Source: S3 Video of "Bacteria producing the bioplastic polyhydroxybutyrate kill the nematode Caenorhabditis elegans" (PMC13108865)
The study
The authors feed C. elegans different bacteria, with or without added metabolites such as lactate, and test how bacteria that make the storage polymer polyhydroxybutyrate (PHB) affect the animal. They also study mutants in nuc-1, which encodes a DNase II homolog secreted into the gut.

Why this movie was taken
It is one of four calcium recordings, of wild-type and nuc-1 animals on Comamonas or PHB-producing (lactate-supplemented) Comamonas. This one shows a nuc-1 mutant on Comamonas, apparently without lactate; the allele is not stated. A young adult moves freely on a thin bacterial lawn after about a day on this diet. The intestine expresses the calcium sensor GCaMP6 (green, brighter when calcium rises), overlaid on greyscale brightfield. GCaMP is absent from the pharynx, which marks the anterior end. Intestinal calcium signals drive the defecation motor program. Single panel. Recordings were 5 min at 15 frames per second; the playback speed is not stated. No clock or scale bar.

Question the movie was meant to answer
When and where does calcium change in the intestine of this animal, and does any change spread?

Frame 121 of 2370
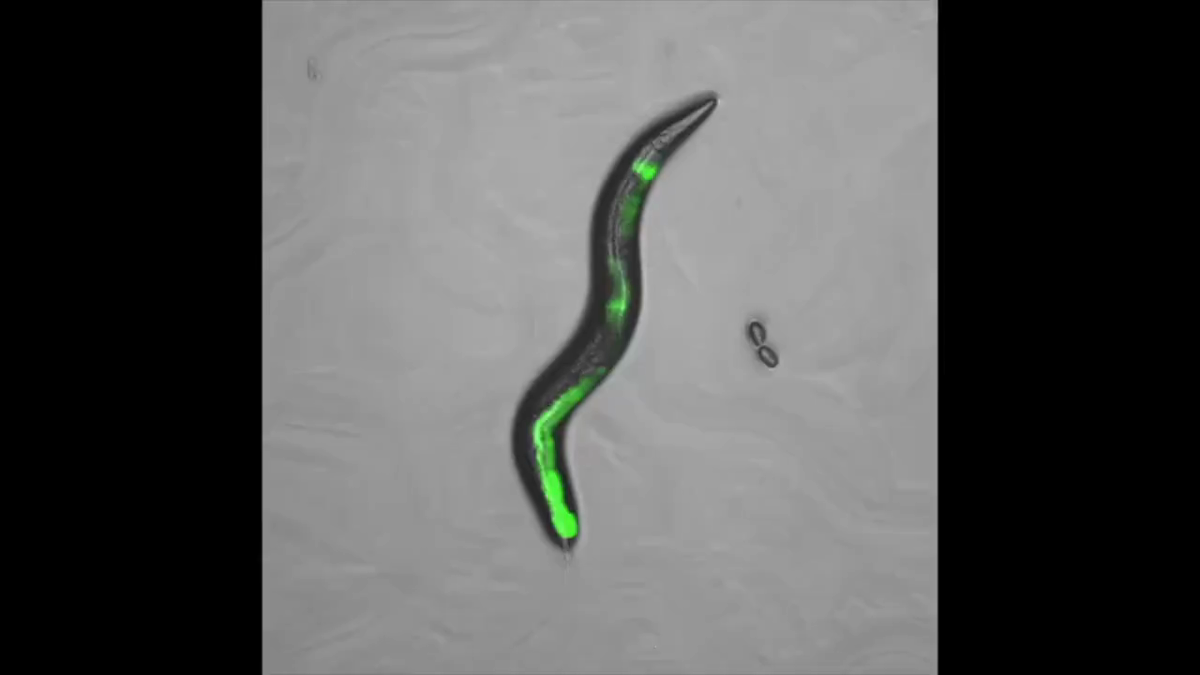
The system is the intestine of a young adult *C. elegans*: a tube of 20 large epithelial cells, joined by gap junctions, that both digests food and keeps time. In well-fed wild-type worms, IP3 receptors release calcium in these cells roughly every 45-50 seconds. The rise usually starts in the most posterior cells and sweeps forward within seconds. It triggers contraction of the posterior body muscles, followed by anterior contraction and, through enteric neurons, expulsion of gut contents. This animal lacks normal NUC-1, a DNase II homolog secreted into the gut, so the recording asks whether calcium pulses still start and spread on Comamonas.

The worm is bent in a crawling posture, its head identified by the GCaMP-free pharynx. The sensor is already uneven along the gut: the cells nearest the tail are brightest, the first cells behind the pharynx form a second, smaller bright spot, and the intestine between them is dim and patchy, fading almost completely just behind mid-body.

Posterior calcium could be high at this moment, perhaps early or late in a pulse. However, uneven sensor expression, or gonad and eggs overlying the gut, could give the same pattern at rest. Only change over time will separate these.

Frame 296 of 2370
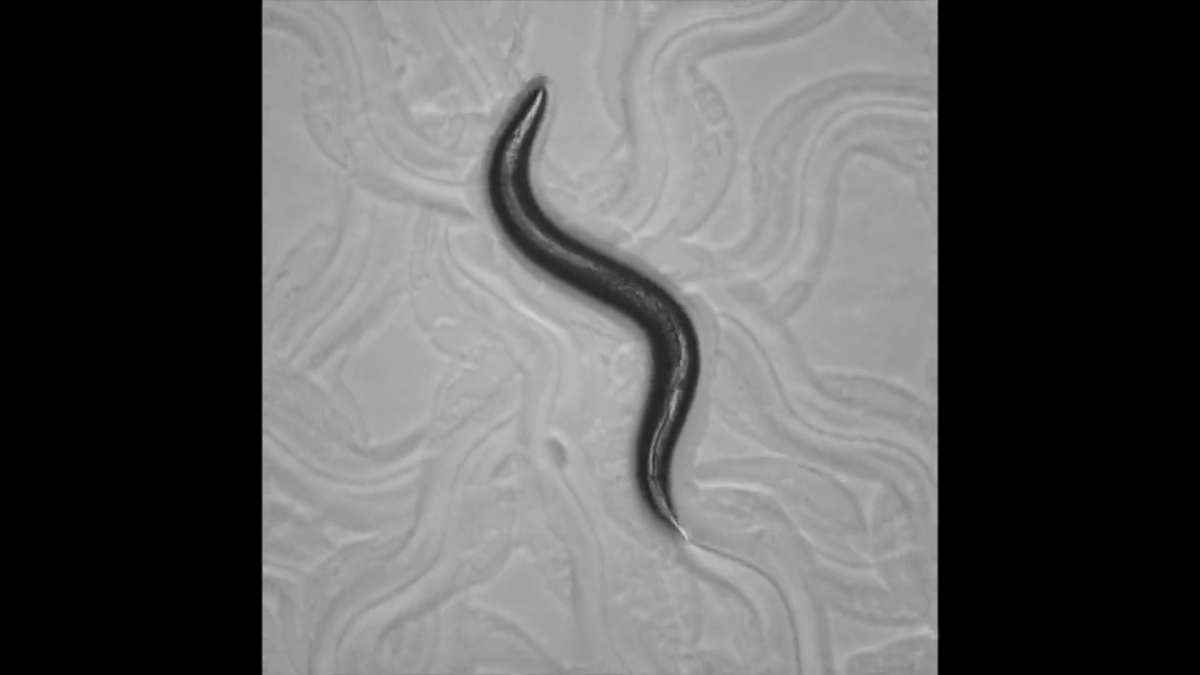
The intestine is ending a calcium pulse and returning to rest. GCaMP fades along the whole gut, so the earlier pattern was mostly raised calcium; static expression or overlying tissue alone could not explain it. The cells do not recover together. The mid-gut fades early and the posterior cells dim sharply, while the first cells behind the pharynx stay bright longest, leaving a faint trace before they too go dark. This order fits a wave that reached the anterior last, but its start and spread were not among these frames; slower clearance or more sensor at the front could also explain it.

In other work, IP3 receptors close and the SERCA pump returns calcium to the endoplasmic reticulum after each pulse; that is probably happening here. The intestine then stays dark while the worm keeps crawling, consistent with the quiet interval between pulses, although low calcium may fall below the display threshold. So this *nuc-1* animal can at least raise and clear intestinal calcium on Comamonas.

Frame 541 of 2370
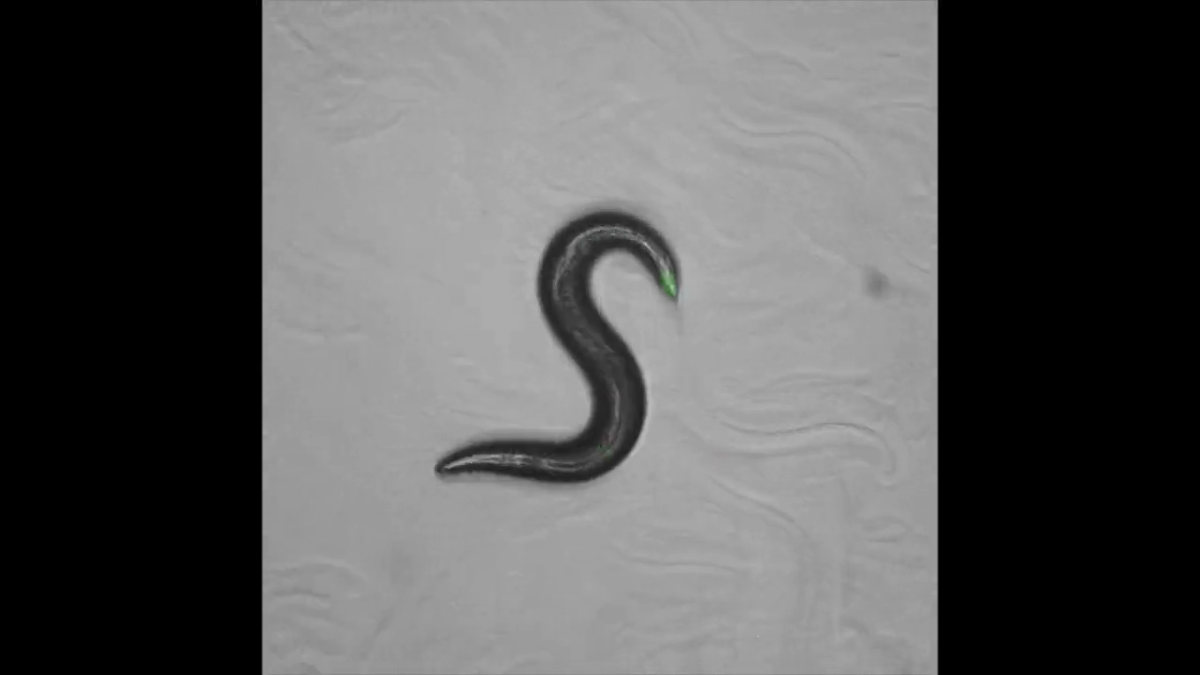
After the quiet interval, the intestine fires a second calcium pulse that engages nearly its whole length. The first cells behind the pharynx show a faint GCaMP signal about 9 seconds before the most posterior cells, and strengthen while the rest stays dark. Once the tail lights, the middle joins within about a second: strong signal runs from tail to mid-body, with weaker patches behind the front cells and only a short dark stretch between. The body is then about 5% shorter, consistent with posterior body contraction.

The two ends probably begin releasing calcium separately, with IP3-receptor activity then recruiting neighbouring cells through gap junctions. The final spread is too fast here to give its direction. The middle clears first, then the front, and by the current frame only the tail cells stay lit. Because the front now clears before the tail, slow clearance or extra sensor at the front becomes a weaker explanation of the first pulse's order.

During recovery the worm backs up twice and then makes an omega turn. In other work, backward locomotion peaks just after the posterior contraction (PMC4657007), so this may belong to the motor program.

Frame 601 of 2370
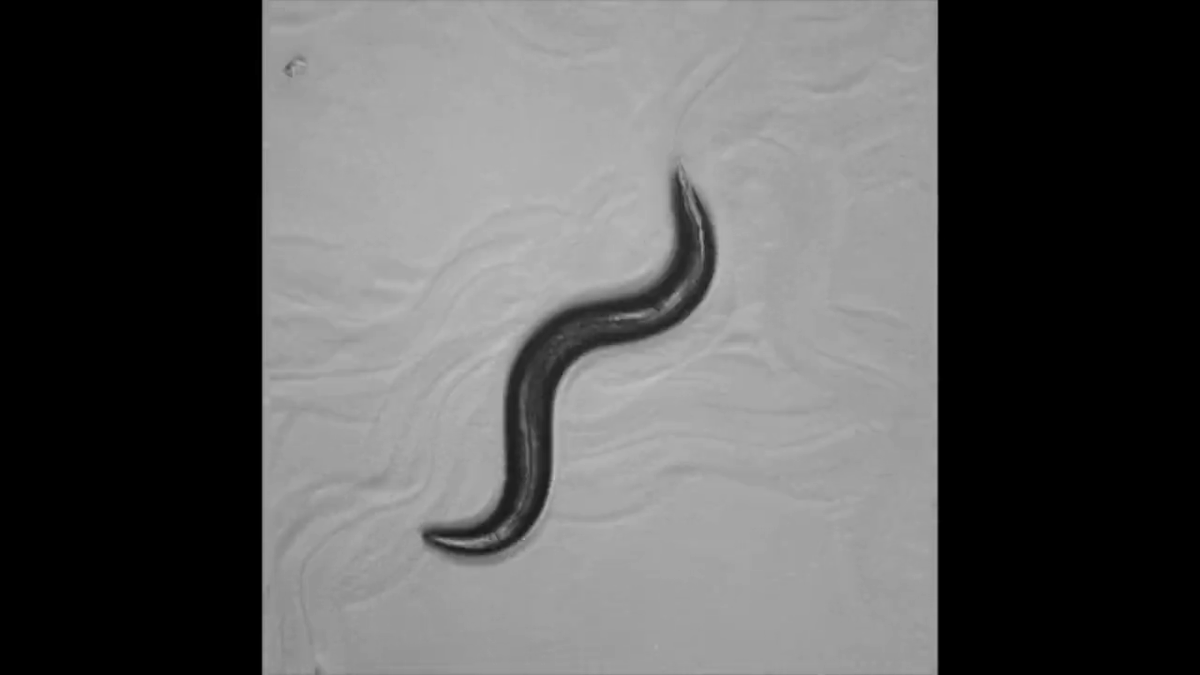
The intestine is ending this second calcium pulse and returning to its quiet state. GCaMP in the most posterior cells, the last to stay lit, holds as a small patch for about 2 seconds and then disappears, and the whole gut stays dark. The mid-gut does not light up again, so the remaining tail calcium does not visibly start another wave. The front was already dark, so in this pulse the front recovers clearly before the tail.

Closing IP3 receptors and SERCA pumping calcium back into the endoplasmic reticulum probably explain the decay; GCaMP's own slow calcium release may prolong the visible tail. Low calcium in the dark gut could still lie below the display threshold. This *nuc-1* animal has now cleared two separate calcium rises, so the activity recurs, but two are too few to establish a regular rhythm.

The worm meanwhile pulls out of its omega turn and crawls off forward in a new direction.

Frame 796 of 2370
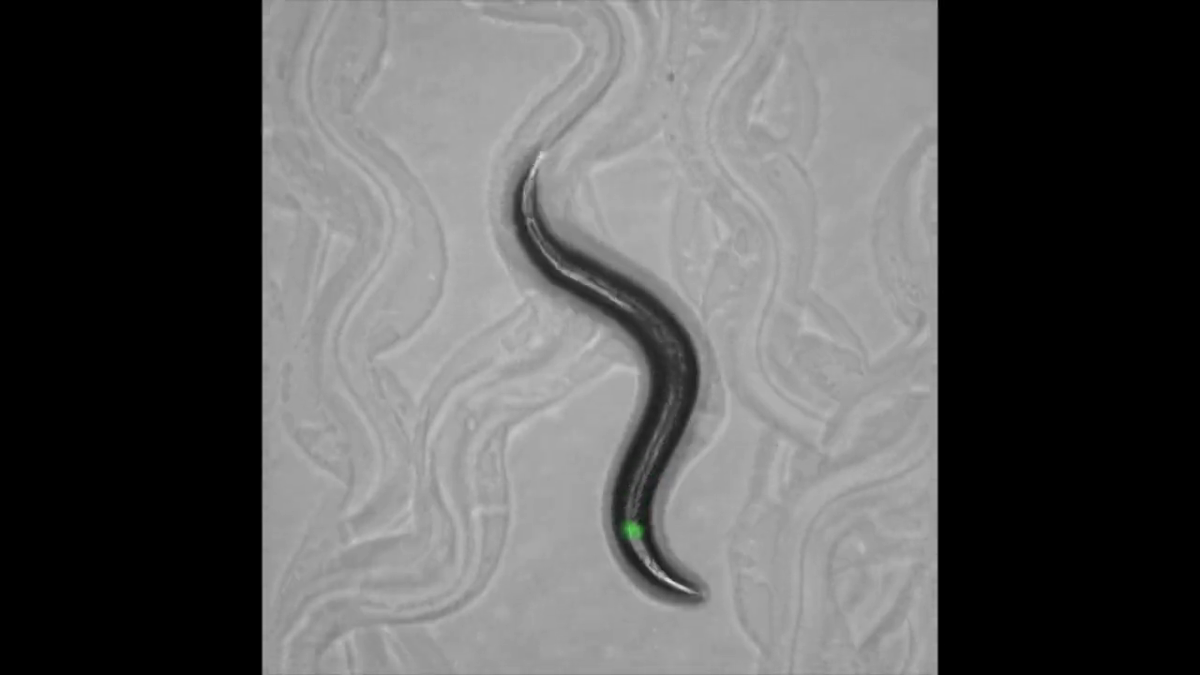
The intestine ends its second quiet interval, and the first cells behind the pharynx are again the first to show raised calcium. GCaMP stays dark along the whole gut at first, then appears as a barely visible trace in these anterior cells and strengthens over about 5 seconds into a compact bright spot. The mid-gut and tail cells remain dark, so no spread is visible yet.

A faint anterior rise also preceded the tail signal in the second pulse. Its repetition supports a genuine early release in the front cells. Probably their IP3 receptors reach threshold before those of the posterior cells, though more sensor or clearer optical access could also reveal a shared rise there first. In other work, wild-type waves start posteriorly (PMC4657007), but the companion wild-type recording on the same bacteria shows the same early front signal, so it is unlikely to result from losing NUC-1.

As the front trace appears, the worm backs up by nearly a body length, then crawls off in a new direction. In other work, backward movement also rises mildly about 8 seconds before the posterior contraction (PMC4657007).

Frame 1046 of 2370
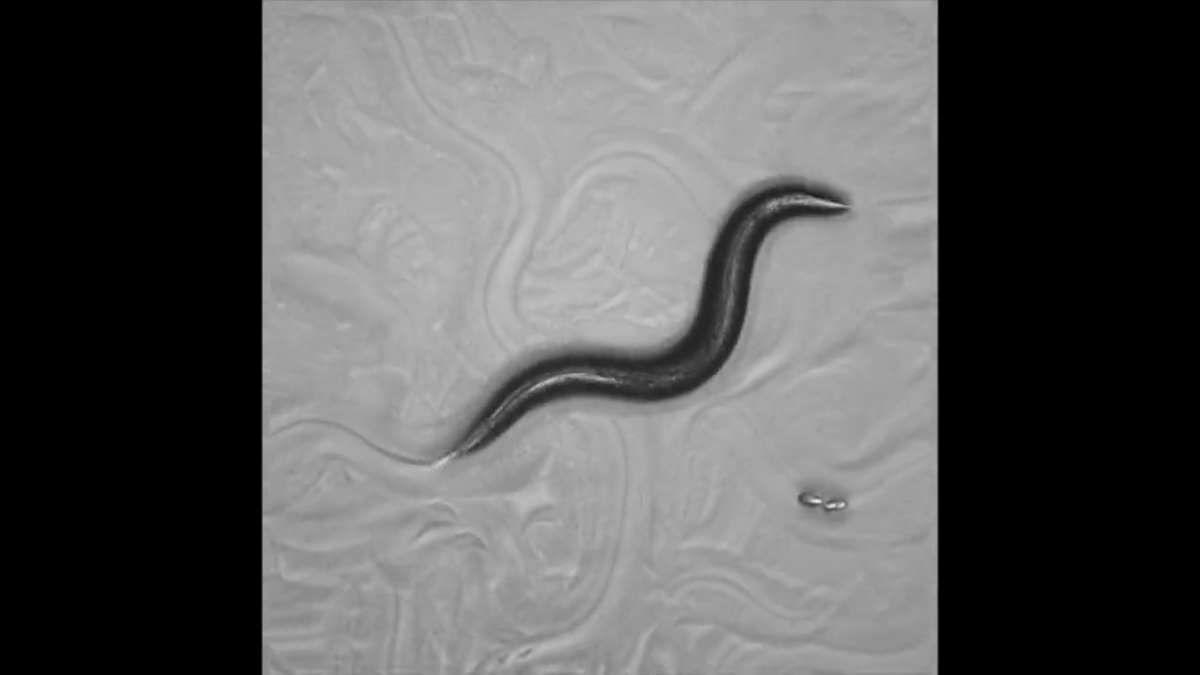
The intestine completes a third calcium pulse, then enters another quiet interval. The tail cells light about 6 seconds after the front's first trace. About 2 seconds later nearly the whole gut becomes active within half a second: strong GCaMP from the tail cells to mid-body, with weaker patches leading to the bright front cells, apart from a short dark stretch near mid-body, where the gonad or eggs may hide signal. So fast a spread suggests middle cells already close to threshold, recruited by IP3-receptor release through gap junctions; its direction is unproven.

The body shortens by about 8% at the peak, consistent with posterior body contraction, and about 2 seconds later the worm backs up by half a body length before moving on. In other work, backward movement peaks between the posterior and anterior contractions (PMC4657007), so this is probably part of the motor program.

The middle clears first, the front next and the tail slightly later, as in the second pulse. Calcium probably returns to the endoplasmic reticulum through SERCA. Three pulses peaking about 46-48 seconds apart now suggest a recurring rhythm in this *nuc-1* animal, near the wild-type period.

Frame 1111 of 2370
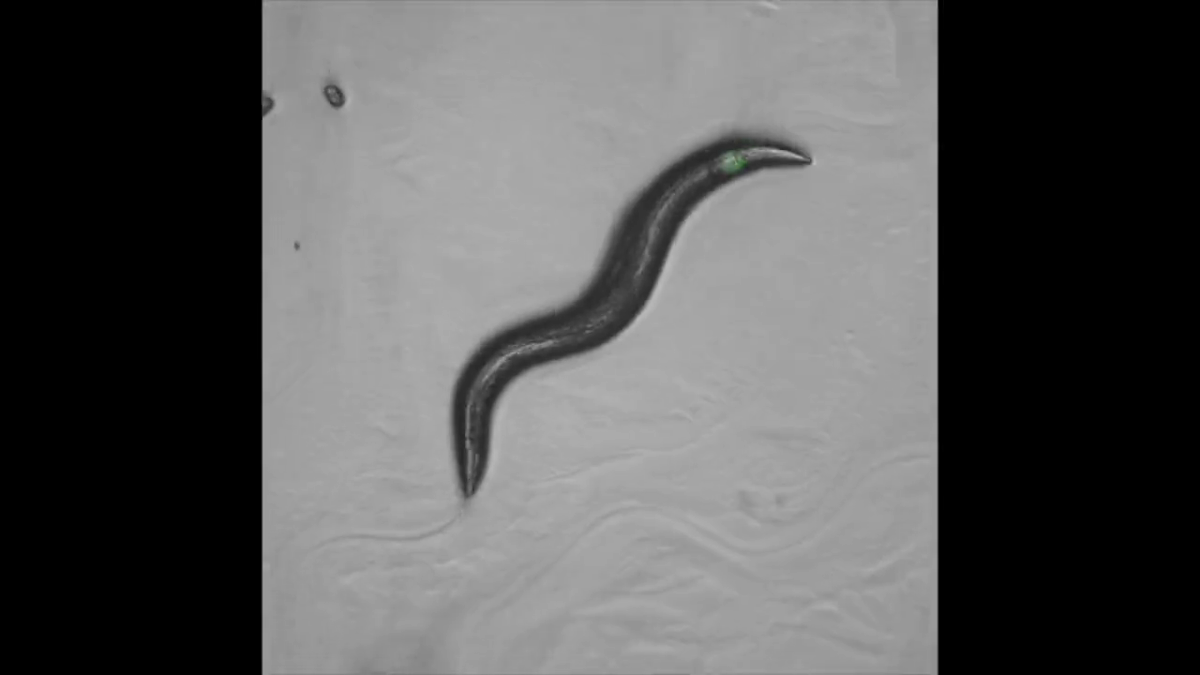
The intestine ends its third quiet interval, and calcium rises in the first cells behind the pharynx while the rest of the gut stays at rest. GCaMP is undetectable along the whole gut through several body bends. A barely visible anterior trace then appears and becomes a distinct spot within about a second, with no visible signal in the mid-gut or tail.

This is the third successive onset led by the front cells, which makes the early anterior rise a consistent feature of this *nuc-1* animal. The front cells probably release calcium first through IP3 receptors, and the short delay shown here has not been enough to recruit their neighbours visibly through gap junctions. A shared rise that shows first at the front, through more sensor or less overlying tissue, remains possible.

The front's first trace comes about 47 seconds after its previous one, against about 49 seconds the time before, which supports a regular rhythm. Whether the tail will join is not yet shown.

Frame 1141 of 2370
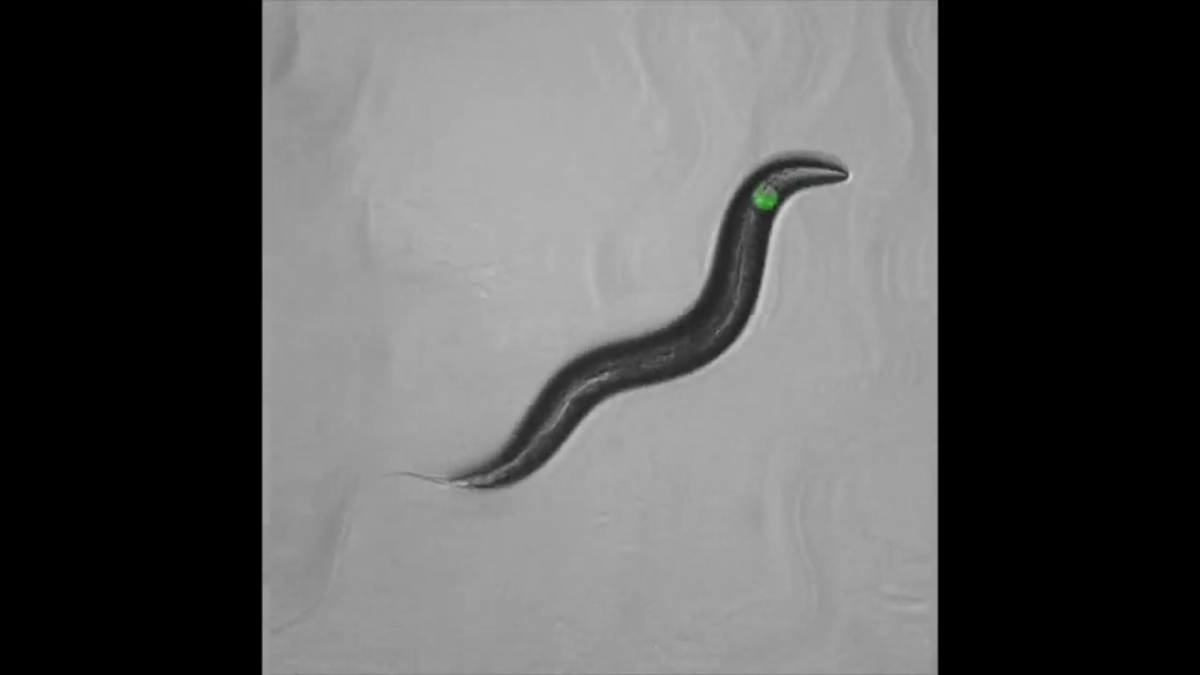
The first intestinal cells behind the pharynx raise their calcium and then hold it, and the rise stays local. Their GCaMP signal climbs from a pale patch to a compact spot over about 2-3 seconds, then levels off for the rest of this 4-second interval. The spot keeps a sharp posterior edge, and the mid-gut and tail stay dark.

A step to a steady level, with nothing further back, weakens the idea of a shared rise that simply shows first at the front. The tail cells became much brighter than the front in earlier pulses, so a comparable rise there should be visible by now. More likely, IP3 receptors in the front cells release calcium first, while cells further back remain below their own release threshold. In other work, gap junctions containing INX-16 carry calcium along the intestine (PMC4657007); here, coupling has not yet passed on enough signal to recruit the neighbours visibly. The worm keeps crawling with no obvious posterior body contraction, as expected while the tail cells are at rest, though crawling bends could hide a weak one.

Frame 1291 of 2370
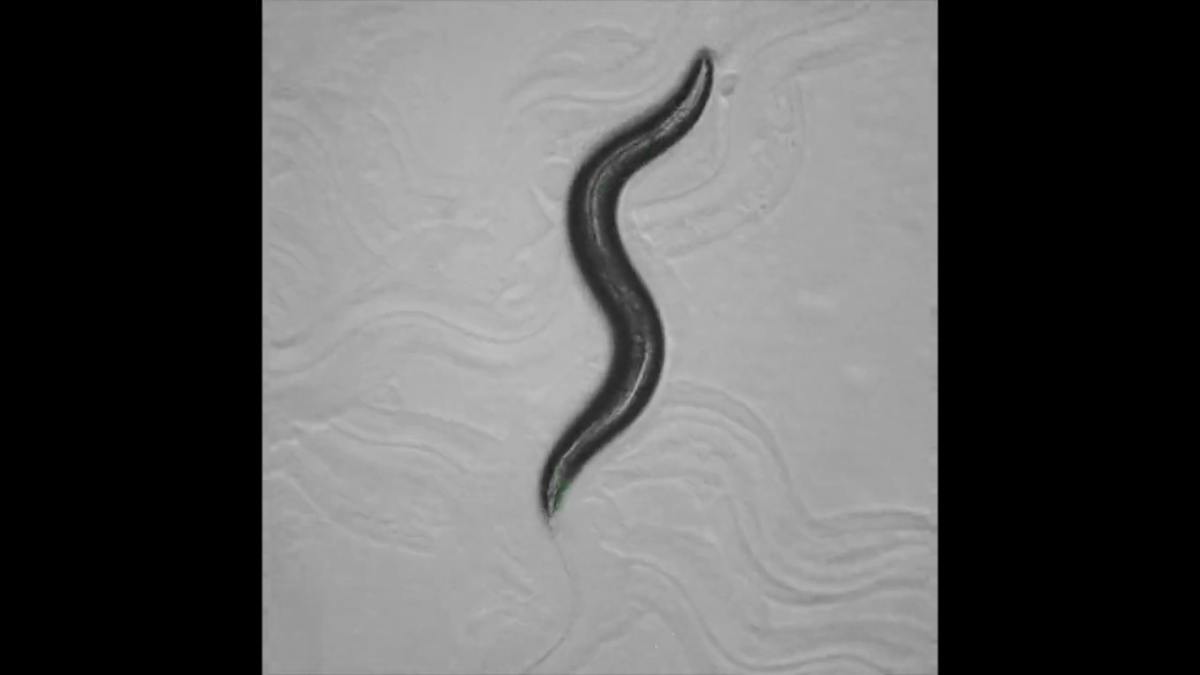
The intestine turns its local anterior rise into a nearly full-length calcium pulse, its fourth, then recovers. About 6 seconds after the front's first trace, the most posterior cells show a faint GCaMP signal with the gut between them dark, so no visible wave carried the front's signal to the tail. Both ends then strengthen together, and about 5 seconds after the tail lit the middle fills within roughly half a second: strong signal from tail to mid-body, weaker patches behind the front cells, and a short dark stretch between. The near-simultaneous filling of both halves suggests recruitment from each end, probably IP3-receptor release relayed by gap junctions.

The tail looks blunter and the body is about 7% shorter at the peak, consistent with posterior body contraction. About 3 seconds later a pale lump appears beside the tail and is left on the lawn as the worm crawls on, which fits expulsion of gut contents, although crossing existing debris could look similar. In other work, the neurons that drive expulsion fire about 3 seconds after the gut wave (PMC9120479). The worm does not reverse during this pulse.

The mid-gut clears quickly; the front goes dark next, while the tail keeps a trace, as in the previous two pulses.

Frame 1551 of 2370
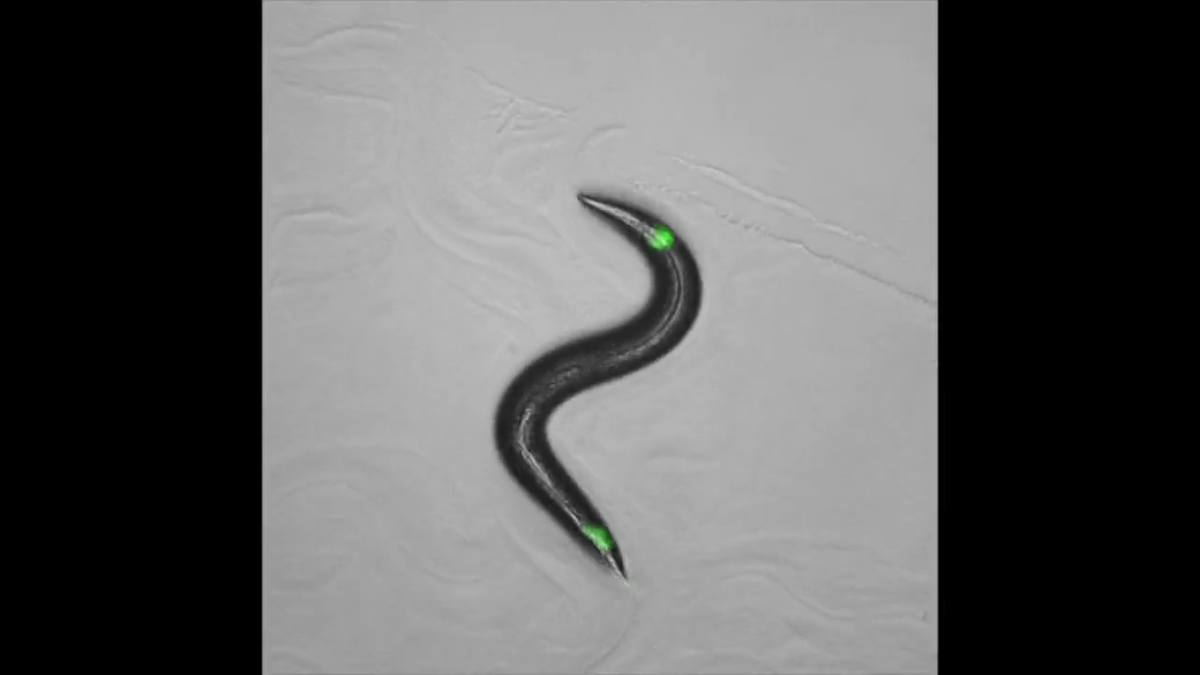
The intestine finishes clearing its fourth calcium pulse, rests, then starts a fifth, again from the front. The last GCaMP trace in the tail cells is gone by the first frames after the previous note, and the whole gut then stays dark. A faint signal returns in the first cells behind the pharynx and becomes a strong, compact spot while the tail is still dark. Only then do the most posterior cells light up, leaving the gut between them dark.

The anterior rise is visible about 8 seconds before the tail's, and starts about 46 seconds after the previous one. Two active ends around a silent middle, as in the previous pulses, support separate release sites, each probably reaching its IP3-receptor threshold alone. A sub-threshold signal through gap junctions could still link them. The tail signal has not yet spread forward, so this pulse has not visibly become a wave.

The worm, which crawled forward through the quiet interval, hesitates and then backs up by over half a body length as the tail lights, before moving forward again in a new direction. Backing up again falls while gut calcium is raised, as in the second and third pulses.

